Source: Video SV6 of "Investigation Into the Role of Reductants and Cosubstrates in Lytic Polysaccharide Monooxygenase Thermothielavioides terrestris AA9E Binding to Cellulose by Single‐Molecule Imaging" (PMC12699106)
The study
The authors use single-molecule TIRF microscopy to watch a fluorescently labelled fungal enzyme, TtAA9E, a copper-dependent LPMO that cuts cellulose oxidatively, on algal cellulose fibrils in vitro. They vary reductant, cosubstrate and copper availability.

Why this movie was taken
It belongs to the tests of active-site copper. The enzyme was stripped of copper (apo form) by overnight incubation in 10 mM EDTA, a metal chelator, and used at 10 times the concentration of the earlier apo recordings. The buffer is the glucose oxidase/catalase oxygen-scavenging system (GODCAT), pH 5, with 10 mM EDTA and no ascorbic acid. Single grey-scale panel: the only label is Cy5 on the enzyme, excited at 637 nm; the fibrils, settled on a BSA-passivated coverslip, are unlabelled. TIRF lights only the region near the glass, about 50 µm across. Camera integration is 1 s per image; the supporting videos are compressed to 7 fps. The file repeats images (3000 frames); no clock or scale bar is visible in the frames supplied.

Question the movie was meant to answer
How does the enzyme behave at the cellulose-bearing surface when its copper has been removed and no ascorbic acid is added?

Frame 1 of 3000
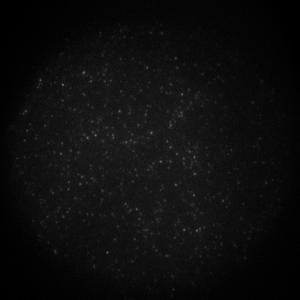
TtAA9E is a fungal copper enzyme that attacks crystalline cellulose. In AA9 enzymes generally, two histidines of the "histidine brace" hold one copper ion on a flat face that docks onto the cellulose chains. A reductant such as ascorbate converts Cu(II) to Cu(I), and the enzyme then uses H2O2 or O2 to oxidise and break a glycosidic bond. Reduction also tends to strengthen substrate binding in related LPMOs. Here EDTA has stripped the copper, ascorbate is absent and GODCAT removes oxygen and peroxide, so catalysis should be off. The experiment therefore asks what binding remains without the metal, with tenfold more enzyme making weak or rare binding easier to catch.

Already at the start, Cy5-labelled enzyme occupies the surface as a few hundred separate, diffraction-limited spots, so copper loss has not abolished surface association. Each spot probably holds one or a few molecules that stayed for much of the 1 s exposure; faster visitors would blur into the haze. Most molecules are scattered, but a few short rows, including a slanting one right of centre, may trace fibrils. With the cellulose unlabelled, I cannot separate fibril binding from sticking to imperfectly passivated glass, and one image gives no residence times.

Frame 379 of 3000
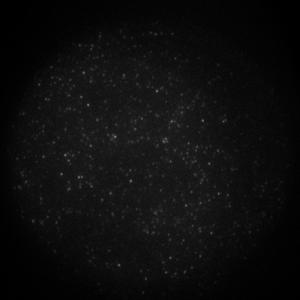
Apo TtAA9E is exchanging at the surface while its population slowly builds. Over these 378 frames, roughly half of the brightest starting positions have lost their signal by the end and others have been filled, while the number of bright spots rises by about 15%, from about 260 to 300. Arrivals therefore slightly outrun losses through unbinding, Cy5 bleaching or blinking, which I cannot separate here. The other half hold signal at both ends, far more than chance overlap would give, by long stays or refilling. I give intervals in frames because sampled images always differ, so the file does not simply repeat each image six times.

Most newcomers are brief: about 70% of spots that appear at an empty position are gone within 10 frames. Their landings fall about twice as densely along a curved line that runs from left of centre up into the slanting band on the right as on either side of it. Many positions along one smooth line fit a cellulose fibril offering equivalent docking places, strengthening the earlier fibril reading. Isolated persistent spots could instead be long-lived molecules or passivation defects. The likely meaning is that residual, reversible binding survives without copper, perhaps through aromatic and polar residues on the flat face.

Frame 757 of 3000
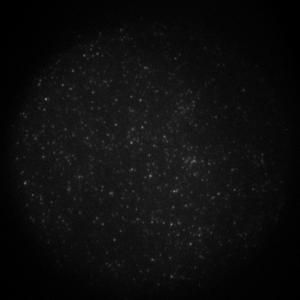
Apo TtAA9E keeps exchanging, and two kinds of occupancy can now be told apart. Most newly arrived spots vanish within about 10 frames, yet about 70% of the brightest positions still carry signal in the next view, 63 frames on. Brief visitors dominate the landings, while long-held or quickly refilled places dominate what is bright at any moment; bleaching and blinking are still mixed in. Bright spots rise by a further 10% or so, to about 330, so losses have not yet caught up with arrivals.

At least two dim spots left of and below the centre hold signal in every view, so they carry either long-bound enzyme or a quickly refilled site. A bright spot near them is present at the start, faint in the next two views, then flashes up again briefly in the fourth, which fits rebinding or Cy5 blinking.

The enzyme repeatedly occupies a band across the centre while the patch just below stays sparse. Binding sites are therefore unevenly distributed, as fibrils would make them, although patchy passivation could do the same. Molecules also crowd briefly at the upper right, then right of centre. No copper-dependent chemistry is needed to explain this; weak, reversible docking probably suffices for the brief visitors.

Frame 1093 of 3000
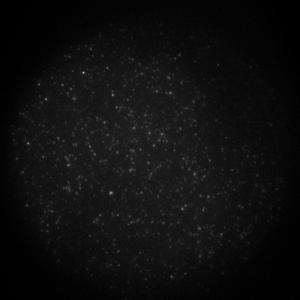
Apo TtAA9E gains a lasting occupant near the centre in these 336 frames. The place is near background until about frame 900, when signal appears within about 10 frames and then holds one level to the end, with a close neighbour joining at times. A sudden arrival followed by steady brightness fits one molecule, or one small aggregate, landing and staying better than a site refilled by passers-by. It sits on the curved line where landings are again about twice as dense as beside it, so it is probably on a fibril.

Enzyme also outlines a nearly straight horizontal row of spots below the centre at the start; the row becomes patchy, then fills distinctly again in the fifth view and at the end, with occupancy shifting among its positions. Independent passivation defects would rarely line up like this, so a second fibril with docking sites that empty and refill is the likelier support.

A persistent site left of and below the centre brightens and dims, suggesting changing occupancy or Cy5 photophysics. The steady central signal shows that dye bleaching need not be fast here, so it probably does not explain most brief visits. Bright spots rise slightly again, to about 350.

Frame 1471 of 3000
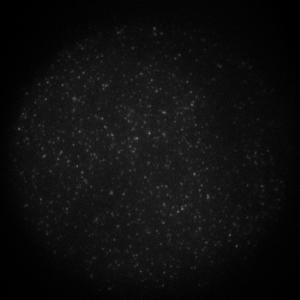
Apo TtAA9E now shows its two kinds of occupancy clearly. About 70% of newly arrived spots are gone within 10 frames and only about a tenth outlast 60, whereas about three quarters of the brightest positions carry signal from one view to the next, 63 frames apart. The occupant near the centre never drops out over the 378 frames and keeps a nearly constant level. Refilling by brief visitors, even at tenfold more enzyme, would leave gaps and jumps, so a single long stay is likelier there. Such holders could be misfolded or aggregated enzyme, or sit in passivation defects, so they need not reflect stronger cellulose binding.

Enzyme marks a short slanting row left of centre in most views, but the row is indistinct at the end, as is the longer horizontal row below the centre. Occupancy of these probable fibrils therefore fluctuates rather than growing. The recurrent bright site left of and below the centre again alternates between bright and faint, fitting rebinding or Cy5 blinking. Overall the number of bright spots still creeps up, by about 7%, probably as occasional long stays add up.

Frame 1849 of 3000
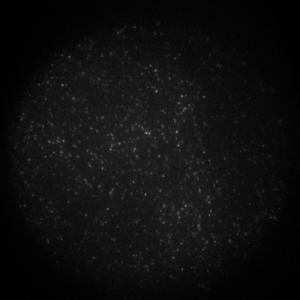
Apo TtAA9E exchanges with no net gain over these 378 frames, and its lasting central occupant now looks like part of a fibril rather than an isolated defect. That site keeps its steady signal without a gap. About 190 frames in, enzyme lights up a short row of bright spots leading to it. Most of the row is gone in the next view, while the site itself persists, now as a close pair. By the end, a fainter line of molecules runs into it along roughly the same path. The row lies on the curved line where landings in this interval are again about twice as dense as beside it. This fits neighbouring cellulose positions filling briefly around one long-held position.

A second bright site, farther left than the recurrent one below the centre, brightens within the first 63 frames, stays bright for about 190 and dims into a short slanting streak, so it too may lie on a fibril. The recurrent site itself sinks to a weak level early on and stays mostly dim. My earlier defect or aggregate explanation is weaker for the central site, though not excluded. Elsewhere about 70% of the brightest positions persist from view to view, while most newcomers last 10 frames or less; dye bleaching or blinking contributes.

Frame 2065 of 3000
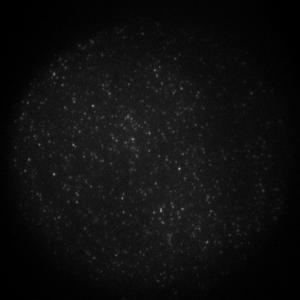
Apo TtAA9E continues a nearly balanced exchange over these 216 frames. About three quarters of the brightest positions keep signal between views 36 frames apart, whereas about 70% of newly arrived spots are gone within 10 frames. Many visits are therefore brief, with dye blinking or bleaching still mixed in, but they are not what keeps most bright positions lit.

The long-held site near the centre carries signal in all seven views. Its close neighbours fill and empty, going from two spots to three, to one, back to two, then to one dominant spot. The faint line that ran into it from the left is lost by the next view, whereas molecules repeatedly mark a short path descending to it from the upper left. Recurrent occupancy along one path supports a fibril there better than the short-lived line does.

Enzyme also marks a short, near-vertical streak below and right of centre in several later views, perhaps another fibril. Far to the left, a particle becomes unusually bright between two views and is dimmer 36 frames later. It is possibly an aggregate or multiply labelled enzyme losing dyes, so brightness alone need not mean stronger binding.

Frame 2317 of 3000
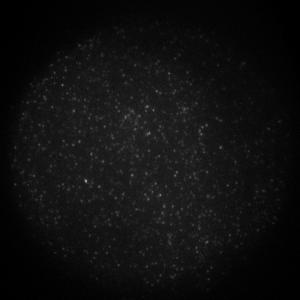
Apo TtAA9E exchanges with a small net gain of bright spots, about 7%, over these 252 frames, and several probable fibrils refill where enzyme bound before. The site well to the left of and below the centre that earlier dimmed to a streak starts with weak signal. A short slanting row appears there about 84 frames in, then a faint streak brightens into a compact spot by the end. Last time the same place went from spot to streak, so both orders now occur. That supports several neighbouring docking positions on a fibril, although Cy5 blinking could contribute, and the place never empties fully.

The near-vertical streak below and right of centre recurs in most views, strengthening its fibril reading, and a short row right of centre is lost and refilled. The long-held site near the centre still carries signal in every view, alternating between one spot and a close pair.

Turnover is fast at some places: a bright cluster below and right of centre largely disperses within 42 frames, and a very bright particle lower left flashes up in only one view, so brightness again does not predict long binding. Most of the brightest positions nevertheless persist from view to view.

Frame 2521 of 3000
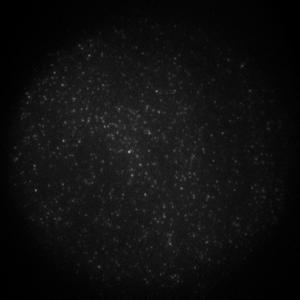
Apo TtAA9E keeps exchanging without net accumulation over these 204 frames, and two previously tracked sites behave differently. The site well to the left of and below the centre flickers strongly for about 110 frames, then falls within about 20 frames to a weak level that lasts for most of the rest. Such a fall could be one or more molecules leaving or their dyes bleaching or switching off; the flicker is too large to count steps.

The long-held site near the centre still carries signal in every view, briefly joined by a neighbour to form a short row. Below it, a faint recurrent spot gains bright neighbours about 136 frames in, and most of that cluster has faded by the next view, 34 frames on, so crowding is again short-lived.

Enzyme also occupies a short horizontal row above the centre at both ends of the interval, and the near-vertical streak below and right of centre persists, with a brighter lower end now. These repeated positions probably mark fibrils, where weak copper-independent docking continues to be reversible.

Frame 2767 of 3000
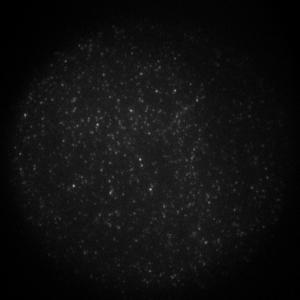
Apo TtAA9E keeps turning over without net accumulation for another 246 frames, and the short horizontal row above the centre shows its positions filling independently. Enzyme holds the left end for about 120 frames. The right end steps up about 60 frames in and then keeps a steady level, becoming the clear one while the left end is weak, and both carry strong signal from about 205 frames. That fits molecules binding separate docking positions on one probable fibril. The right end also goes dark once, for no more than about 10 frames, and returns at the same level, which fits Cy5 blinking better than a new arrival.

Just below the centre, the bright molecule seen at the start is gone by the next view, 41 frames on. Different spots then appear along a short descending slant, ending as a bright pair. With such gaps, I cannot tell sliding from independent landings; landings are probably enough.

The long-held site near the centre still carries signal in every view at an unchanged level, while the slanting band right of centre is marked again. The near-vertical streak has lost its bright lower end, so occupancy there is also reversible.

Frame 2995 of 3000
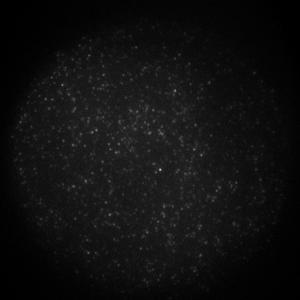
Apo TtAA9E exchanges without net change over these 228 frames, but it ends with about 55% more bright spots than at the start, roughly 410 against 260, because the earlier slow build-up was not reversed. On the probable fibril above the centre, the right end carries signal in all seven views, apart from a dropout of no more than about 10 frames between two of them with return to its former level, as expected for Cy5 blinking. The left end is faint or lost about 114 frames in, returns by the next view and is faint again at the end, supporting independent docking positions or blinking.

Just below the centre, one molecule of the bright pair is gone by the second view and the other by the third. A different bright spot appears nearby in the last two views. The long-held site near the centre still carries steady signal. Beside it, enzyme marks a short descending streak from the third view to the end, varying in brightness, probably another fibril segment with overlapping occupants.

Overall, stripping copper and omitting ascorbate leaves surface association that is mostly brief but partly long-lived, and apparently partly fibril-directed. Without labelled cellulose, a cellulose-free control or copper-loaded comparison, this movie cannot establish binding specificity or how much affinity copper adds.

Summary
TtAA9E normally carries copper on a flat face that docks onto cellulose, where reductant and cosubstrate enable oxidative cutting. Here EDTA removed the copper, ascorbate was omitted and GODCAT scavenged oxygen, so catalysis should be off. I give times in frames: sampled images never repeat as a sixfold repeat requires, so the conversion to seconds is uncertain.

Enzyme already occupied a few hundred surface positions at the start. It then behaved as two populations. About 70% of new arrivals vanished within 10 frames, mixing unbinding with Cy5 bleaching and blinking. Most positions that were bright at any moment, however, still carried signal 36 to 63 frames later. One occupant near the centre arrived at about frame 900 and kept a steady level to the end.

Landings were about twice as dense along a curved line, roughly 25 µm long, running from left of centre through the slanting band on the right, and this held throughout. It is probably a fibril, joined by shorter rows below and above the centre.

Bright spots rose from about 260 to 410, mostly before about frame 1500, while the rate of detected new landings did not increase. Spot sharpness did not change, so focus is an unlikely cause.

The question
The movie answers this partly. Apo TtAA9E without ascorbate still associates with the cellulose-bearing surface, mostly in brief visits but with a long-lived minority that dominates the bright spots. The curved track of landings suggests that some binding is to fibrils, though most landings fall elsewhere on the surface.

Copper and ascorbate are therefore not strictly required for surface association, if copper stripping was complete. The movie cannot show how much either strengthens binding, because tenfold enzyme raises landing frequency and there is no cellulose-free comparison. In the related NcLPMO9C, ascorbate strengthened cellulose binding by the copper enzyme but not by the apo form (PMC5798298). Nor does the movie test catalysis.

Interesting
First, some positions stay lit very long. The central one has no gap for about 2,100 frames at near-constant brightness, so a single long-stayer is likelier than refilling; another at the upper left is lit almost throughout. They could be high-affinity cellulose defects, aggregates or passivation gaps. Labelling fibrils, diluting enzyme and counting bleaching steps would separate these.

Second, positions along probable fibrils fill and empty separately. One position above the centre twice went dark briefly and returned at its former level, as blinking would do, so some apparent rebinding is not real. I am confident of the curved line and moderately confident of separate docking positions. Super-resolved landing maps on labelled fibrils, with faster imaging to detect sliding, would test them.

Third, the population rises without faster arrivals. Occasional long stays adding up is my favoured explanation; slow adsorption to deteriorating passivation is another. The companion recording with ascorbate (SV7) also rises, about twofold, so the rise does not depend on leaving ascorbate out. Counting spots over time on cellulose and on bare BSA-coated glass would distinguish these.

